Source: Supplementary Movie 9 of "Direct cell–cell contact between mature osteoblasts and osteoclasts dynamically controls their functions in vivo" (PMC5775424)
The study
The authors use intravital two-photon microscopy in the skull bone of living, anaesthetised mice to film mature osteoblasts (bone-forming cells) and mature osteoclasts (bone-resorbing cells) together, and ask how they are arranged, whether they interact, and whether intermittent parathyroid hormone (PTH) treatment alters this.

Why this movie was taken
It belongs to a set filming bone-resorbing activity in control and PTH-treated mice. This Col2.3-ECFP/TRAP-tdTomato mouse had PTH injections (40 µg/kg/day, 5 days a week) for 3 weeks, and the pH-sensing probe pHocas-3 daily for 3 days before imaging. Cyan: mature osteoblasts (ECFP). Red: mature osteoclasts (tdTomato). Green: pHocas-3, which fluoresces in acidic surroundings and marks local sites of resorption. Blue: bone tissue (second harmonic generation). Single panel; each frame is a maximum-intensity projection of a z-stack, so overlapping colours need not mean touching cells. Stacks were taken every 5 min according to the methods; the printed clock runs from 0:00:00 to 4:00:00 (h:min:s). Scale bar 50 µm.

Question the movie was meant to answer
After 3 weeks of PTH, where and when does acid signal appear relative to the osteoclasts and osteoblasts, and how do the cells behave over 4 h?

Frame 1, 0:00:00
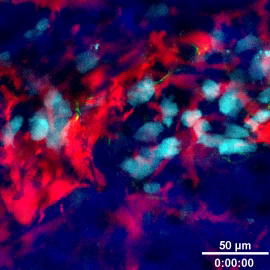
The bone surface lining a marrow cavity of the skull is being remodelled by two opposing cell types. Osteoblasts lay down matrix. Osteoclasts, which are multinucleate cells of the macrophage lineage, seal onto bone and pump protons through V-ATPases to dissolve mineral, while secreted proteases such as cathepsin K digest the collagen. TRAP-tdTomato marks osteoclasts whether or not they are resorbing, so pHocas-3 supplies the missing readout: probes of this kind bind mineral through a bisphosphonate and fluoresce when protons reach them (PMC6443987). Intermittent PTH is known to favour formation, acting directly on osteoblast-lineage cells and on osteoclasts largely through their RANKL. The film asks whether acid appears where the two populations mix.

At the start, both populations are abundant and intermingled. Plump osteoblasts, roughly 15 µm across, sit in groups, a shape consistent with active matrix synthesis, while osteoclasts spread between them as large, branched bodies, some bordering bone. Pale overlaps may be contacts or simply cells stacked in depth. Acid signal is sparse: short threads at an osteoclast's tip beside the left osteoblast cluster, near another osteoclast above, beside a few osteoblasts, and, faintly, on bone just off the edge of a broad osteoclast. The large osteoclast bodies at lower left show almost none, so most osteoclasts here are probably not resorbing strongly now, although fixed fluorescent fibres could explain some threads.

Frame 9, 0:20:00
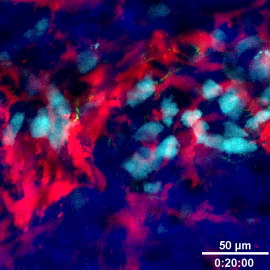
The osteoclasts are remodelling their edges while their main bodies and the osteoblasts stay put, so over 20 min this is local shape change rather than migration. At lower left, the bright part of an osteoclast's tapering process along the bone shortens by roughly 6 µm, leaving only thin cytoplasm between it and the foot of the elongated osteoclast beside it. That elongated osteoclast, which borders the left osteoblast cluster, narrows near its top, and a small projection comes to overlie the cluster's edge, perhaps probing it, though depth overlap is equally possible. Actin-driven protrusion and retraction probably underlies these movements. The osteoblasts only shift slightly, as expected of cells anchored to matrix.

pHocas-3 shows no clear new acid site. The thread at the left osteoclast's tip persists, and near the upper osteoclast the signal remains as the tdTomato over it fades. Sustained acidification under a thin or out-of-plane osteoclast edge could explain this, but threads that hold still while osteoclasts move strengthen the earlier caution about fixed fluorescent fibres. Strong resorption still has not been shown.

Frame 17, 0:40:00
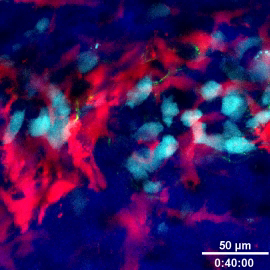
The osteoclasts keep reshaping in place, and their contacts with osteoblasts look brief. The small projection lying over the left osteoblast cluster has withdrawn within 5 min, consistent with transient probing, while the cell's broad border against the cluster persists. At the right edge, another osteoclast overlaps the end of a bright osteoblast at about 0:30–0:35, then draws back by 0:40 with a ragged margin, although depth overlap could give the same picture. The osteoclast below the central osteoblasts curls its narrow tip around a dark, rounded gap that was already beside it at the start. The gap lacks collagen signal as well as tdTomato, so it is probably a recess, pore or unlabelled cell rather than a vacuole. The lower-left osteoclasts open gaps between their strands, which suggests that thin cytoplasmic sheets are being pulled back. The osteoblasts barely move.

These shape changes bring no clear new pHocas-3 signal: the remodelled tip stays dark, and the threads keep their positions even as the upper osteoclast thins and pulls away from one of them. So far, osteoclast motility does not report resorption. Persistent threads could be lasting acid pockets, but fixed autofluorescent fibres remain at least as plausible.

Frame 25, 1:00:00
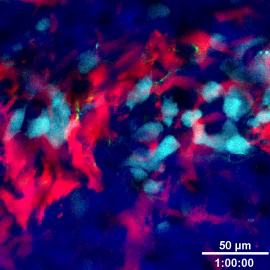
The lower-left osteoclasts may be starting to acidify the bone beneath them, the first sign of resorption appearing within these cells. From about 0:50, faint pHocas-3 specks arise over two patches of the lower-left mass, and by 0:55 another appears on the lower flank of the elongated osteoclast beside the osteoblast cluster. They persist to 1:00 and were absent earlier, so fixed autofluorescent fibres explain them poorly. Small acid pockets under newly sealed membrane are likely, though acidic vesicles carrying probe or a slight focus shift remain possible.

These osteoclasts stay in place while rearranging: one gap within the mass largely fills, another slit widens, and a strand beside a new speck thickens. Local spreading could therefore accompany sealing, even though earlier motility did not predict acid.

Among the central osteoblasts, the lower curved group resolves into an elongated cell and a small oval one as osteoclast fragments come into view beside them; depth shift could contribute. The specks lie away from these osteoblasts, while the older threads remain unchanged.

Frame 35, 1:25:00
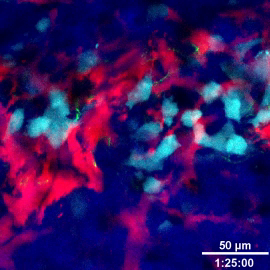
The lower-left osteoclasts now look more convincingly like resorbing cells. The pHocas-3 specks that arose around 0:50 have lasted about 35 min and strengthened: the two patches over the mass sharpen into short streaks, and the speck on the elongated osteoclast's flank roughly doubles between 1:00 and 1:25. Persistence as the cytoplasm shifts favours local acid pockets against bone over passing vesicles, though a projection cannot prove a sealed zone, and slight focus change could add brightness.

Osteoclasts are also changing which bone they cover. The mass closes its dark slit with thin cytoplasm. The broad osteoclast beyond the elongated one spreads a thin foot over bone and covers the short thread that had lain just off its edge, with only a trace of new signal beside it by 1:25. By contrast, the elongated osteoclast withdraws its tip from the thread beside the left osteoblast cluster, and its overlap with the cluster narrows. That thread stays bright without tdTomato over it, so it is probably a fixed fibre or residual signal rather than active pumping.

The central small oval osteoblast fades, probably covered or out of depth, while most neighbours hold position.

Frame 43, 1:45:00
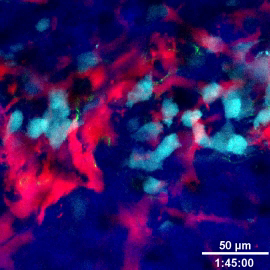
A third osteoclast site probably begins to acidify while the lower-left ones continue. Beneath the foot that the broad osteoclast has spread over bone, a faint pHocas-3 arm about 5 µm long extends from the old short thread by 1:45. Cytoplasm covered this spot before the signal grew, the order expected if spreading leads to sealing and then pumping, though a slow depth shift could also contribute. Over the mass, total signal still rises, and the left patch has become a broken ring about 8 µm across, as might be expected if acid collects around a small pit or the rim of a sealed area. The ring's shape is tentative at this resolution. The speck on the elongated osteoclast's flank persists but loses about a third of its brightness.

The mass's cytoplasm stays mobile: the old slit fills further and a gap opens beside the link to the elongated osteoclast's foot, though the link holds.

Elsewhere, osteoclasts leave acid-type signal behind. The upper-right osteoclast retracts from its thread by 1:40 and lies elongated across a neighbouring osteoblast, and tdTomato also leaves a thread above the broad osteoclast. Both threads persist, strengthening the fixed-fibre or residual-signal reading. An osteoclast process beside the central curved osteoblast disappears by about 1:40, again suggesting brief contact, although it could have left the imaged depth. The osteoblasts hardly move.

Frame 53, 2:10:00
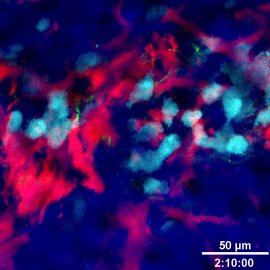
The broad osteoclast's acid site grows as one of its neighbour's sites closes. The pHocas-3 arm along its edge brightens by nearly half and joins the old thread into an arch, while the cell keeps its place. In earlier intravital work, resorbing osteoclasts adhered firmly and non-resorbing ones moved along bone (PMC6443987), so sustained sealing and pumping are plausible here. On the elongated osteoclast, the flank speck weakens by 1:55 and is lost by 2:00–2:05. Nearby threads stay bright, so general loss of probe signal is unlikely; pumping has probably slowed or the seal has loosened there.

Over the mass, the ring and streak lose definition, yet their summed signal falls by less than a tenth. The acid is therefore probably spreading or being redistributed rather than ending, though blur from a depth shift could look similar. The link to the elongated osteoclast's foot thins from 1:50 and parts by about 2:05, leaving bare space, and another gap opens below the osteoblast cluster. This could be separation of two cells or retraction of one cell's arm.

Among the central osteoblasts, osteoclast processes extend around the upper cells and reappear beside the curved cell, with no new acid signal. The osteoblast bodies stay put, but the left cluster has pushed a thin ECFP-positive edge several micrometres across the elongated osteoclast's top, so osteoblasts may also remake the border between the two cell types.

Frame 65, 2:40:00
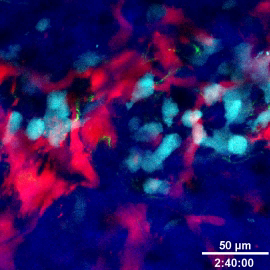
The broad osteoclast keeps acidifying its edge, while the lower-left osteoclasts briefly remake the connection they had lost. The bright part of the arch grows from about 17 to 30 µm² by 2:40 under cytoplasm that stays in place, as expected of a maintained sealed pocket, although a slow depth shift could add brightness. Over the mass, the two patches merge into one softer, arched band about 17 µm long whose summed signal is no lower than at 2:10. Acid output there has probably spread over more bone rather than stopped; blur cannot be excluded.

The mass pushes its margin toward the elongated osteoclast, whose foot has narrowed to a point facing it. A thin strand joins them at 2:30, breaks at 2:35 and is present again by 2:40. This could be a regrown arm of one cell or renewed contact between neighbours; fusion cannot be inferred from a projection. Thin cytoplasm also refills the hole below the osteoblast cluster.

Osteoclasts elsewhere mostly retract. Processes around the upper central osteoblasts vanish between 2:20 and 2:40, and the lower-right branched osteoclast shortens from roughly 60 to 30 µm, though depth shift could contribute. The bright threads hold their places, again favouring fixed fibres or residual signal. The osteoblasts remain settled; the curved pair now looks like two distinct cells.

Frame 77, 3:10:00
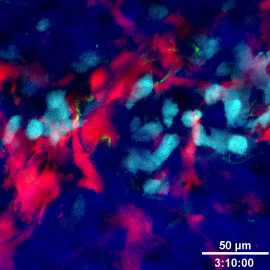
The acid signal over the lower-left mass now falls as these osteoclasts give up their renewed connection. The mass's summed pHocas-3 signal drops by about half between 2:40 and 3:10 and what remains gathers into one small patch, so pumping has probably slowed, although depth shift could contribute. The thin overlap with the elongated osteoclast lasts to about 2:50, fades through 3:00 and is gone by 3:05. By 3:10 the mass has drawn in and rounded, leaving roughly 15 µm of mostly bare space with a small tdTomato remnant in it. The elongated osteoclast narrows but keeps its foot directed toward the mass. Repeated joining and parting suggests transient contact or a cycling arm rather than stable fusion. Retraction and falling acid coincide, but neither need cause the other. The broad osteoclast's arch stays bright throughout, so the decline is local to the mass.

Elsewhere, the lower-right osteoclast continues shortening, to about 15 µm, while the one below the central osteoblasts spreads a branched foot and tdTomato appears beside the lowest osteoblast. No new acid signal accompanies either change. Overlap on several osteoblasts recedes, but these cells hold position. The curved pair again looks continuous, so its earlier separation into two cells is uncertain. The bright threads persist.

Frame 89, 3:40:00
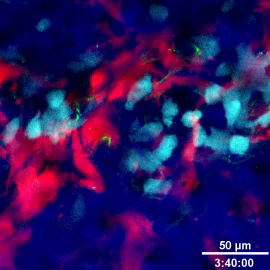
The elongated osteoclast may be opening a new acid site while its broad neighbour acidifies more strongly. A pHocas-3 speck about 2 µm across, only a trace at 3:10, brightens at the elongated cell's foot by 3:20–3:25 and persists to 3:40. The foot stays planted on bone, so local sealing and proton pumping are plausible, though a vesicle or slight depth shift could also contribute. The broad osteoclast's arch brightens by about a third and its bright area approaches 40 µm², making it the largest acid site now. Over the mass, the remaining signal wavers and weakens to a faint, diffuse patch, to which weak ECFP beneath could contribute.

The elongated cell draws its upper end off the thread beside the osteoblast cluster by 3:30, and the thread stays bright, as expected of a fixed fibre or residual signal. The mass again sends thin, changing processes toward the foot, ending in a faint bridge, which fits repeated probing better than stable fusion.

Elsewhere, the lower-right osteoclast almost vanishes, and one at the right edge extends a thin process to an osteoblast without new acid. The osteoblasts stay put, but one beside the cluster tapers into a short point, so they are not entirely static in shape.

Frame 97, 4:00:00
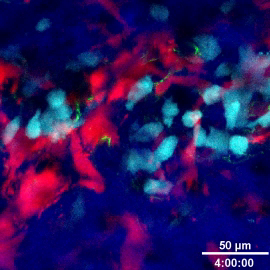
The elongated osteoclast's second acid site is short-lived, whereas the broad osteoclast's site is still at its strongest. The pHocas-3 speck at the elongated cell's foot persists through 3:55 but is almost lost at 4:00, after roughly 40 min, although the foot stays planted. Local pumping has probably stopped or the seal has leaked, unless the site slipped out of depth. The broad osteoclast's arch peaks at 3:55–4:00, so this decline is not general. The mass keeps a faint, diffuse signal, withdraws its bridge by 3:45, then spreads a thin, frayed margin toward the foot without clearly rejoining it.

Osteoclast cytoplasm spreads farther over the left osteoblast cluster at 3:45–3:55, then partly recedes, again suggesting brief contact. A strand appears between the curved pair, which now favours two cells. Neither brings new acid, and the osteoblasts hold position.

Over 4 h, the convincing acid changes are few and small: transient specks and a fading patch in the lower-left cells, and one site that builds for over two hours under a broad osteoclast that stays in place. All lie within or at the edges of osteoclasts away from osteoblast bodies, and contrast with the unchanging threads. This fits limited resorption amid frequent osteoclast probing, but attributing it to PTH needs the control movies.

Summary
Osteoblasts build matrix while osteoclasts seal onto bone, pump protons and dissolve mineral; pHocas-3 reports that acid. From 0:00 to 4:00 the osteoblasts stay largely in place, changing mainly in outline, while osteoclasts continually extend and withdraw processes without much net migration. Their overlaps with osteoblasts come and go within minutes to tens of minutes, although some last. Most pHocas-3 threads persist even where osteoclasts leave, suggesting fixed fibres or residual signal. Against these, a lower-left osteoclast mass gains acid specks at about 0:50; they sharpen by 1:25, form a broken ring at 1:45, merge into a softer band of similar total signal by 2:40, then halve by 3:10, leaving a faint patch. A neighbouring elongated osteoclast shows one flank speck (0:55–2:00) and one foot speck (about 3:15–3:55). The longest-growing site is the broad osteoclast's: it spreads over a pre-existing faint thread by 1:25, then an arch of signal builds from there to almost 40 µm² by 4:00. Resorption therefore appears patchy, mixing brief episodes with one sustained site.

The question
The movie answers this partly. New acid signal arises within or at the edges of a few osteoclasts, about 15 µm or more from bright osteoblast bodies, although the foot speck lies about 13 µm from a dim ECFP cell that may be buried in bone. Many osteoclasts show none. Older threads lie near both cell types, including beneath the right-central osteoblasts, but cannot be assigned confidently to active pumping; similar threads lie off the osteoclasts in the control and 1-week PTH movies. Osteoclasts reshape quickly and overlap osteoblasts repeatedly; osteoblasts mostly hold position. Overlaps bring no clear new acid at the overlap itself, but projections cannot prove contact. Reviews by the same group report that osteoclasts touching osteoblasts do not resorb, and that intermittent PTH mixes the two populations (PMC6443987), which this film fits. Away from ECFP, pHocas-3 occupies about 1% of osteoclast area here, against about 4% in both the control and 1-week movies. With one field each and display settings unknown, that contrast is suggestive and cannot establish an effect of PTH.

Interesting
Acid sites differ in lifetime: specks last 40–65 min, while the broad osteoclast's arch grows for over two hours. There, the cell spreads before acid rises, and then stays in place. Osteoclasts might alternate brief sealing with sustained resorption; cultured osteoclasts show both intermittent pits and continuous trenches (PMC5482982). Confidence is moderate for the timing and low for the mechanism. Imaging actin rings with a pH-insensitive bone-bound reference, and adding a V-ATPase inhibitor, would test this.

An osteoblast about 20 µm across becomes prominent where the upper-right osteoclast had been, beside the persistent thread (compare 0:00, 1:45 and 3:10). It could be occupying vacated bone, but a depth shift is at least as likely; confidence in true replacement is low. Tracking cells in the original z-stacks, then labelling new matrix later, would test it.

The lower-left mass and elongated osteoclast part by 2:05, touch thinly at 2:30 and from 2:40 to about 2:50, and are apart again by 3:05. They may be probing each other, or one cell may be cycling an arm. The cycle is fairly clear, the cell identities uncertain. Mosaic membrane labels or photoconversion would separate these possibilities.

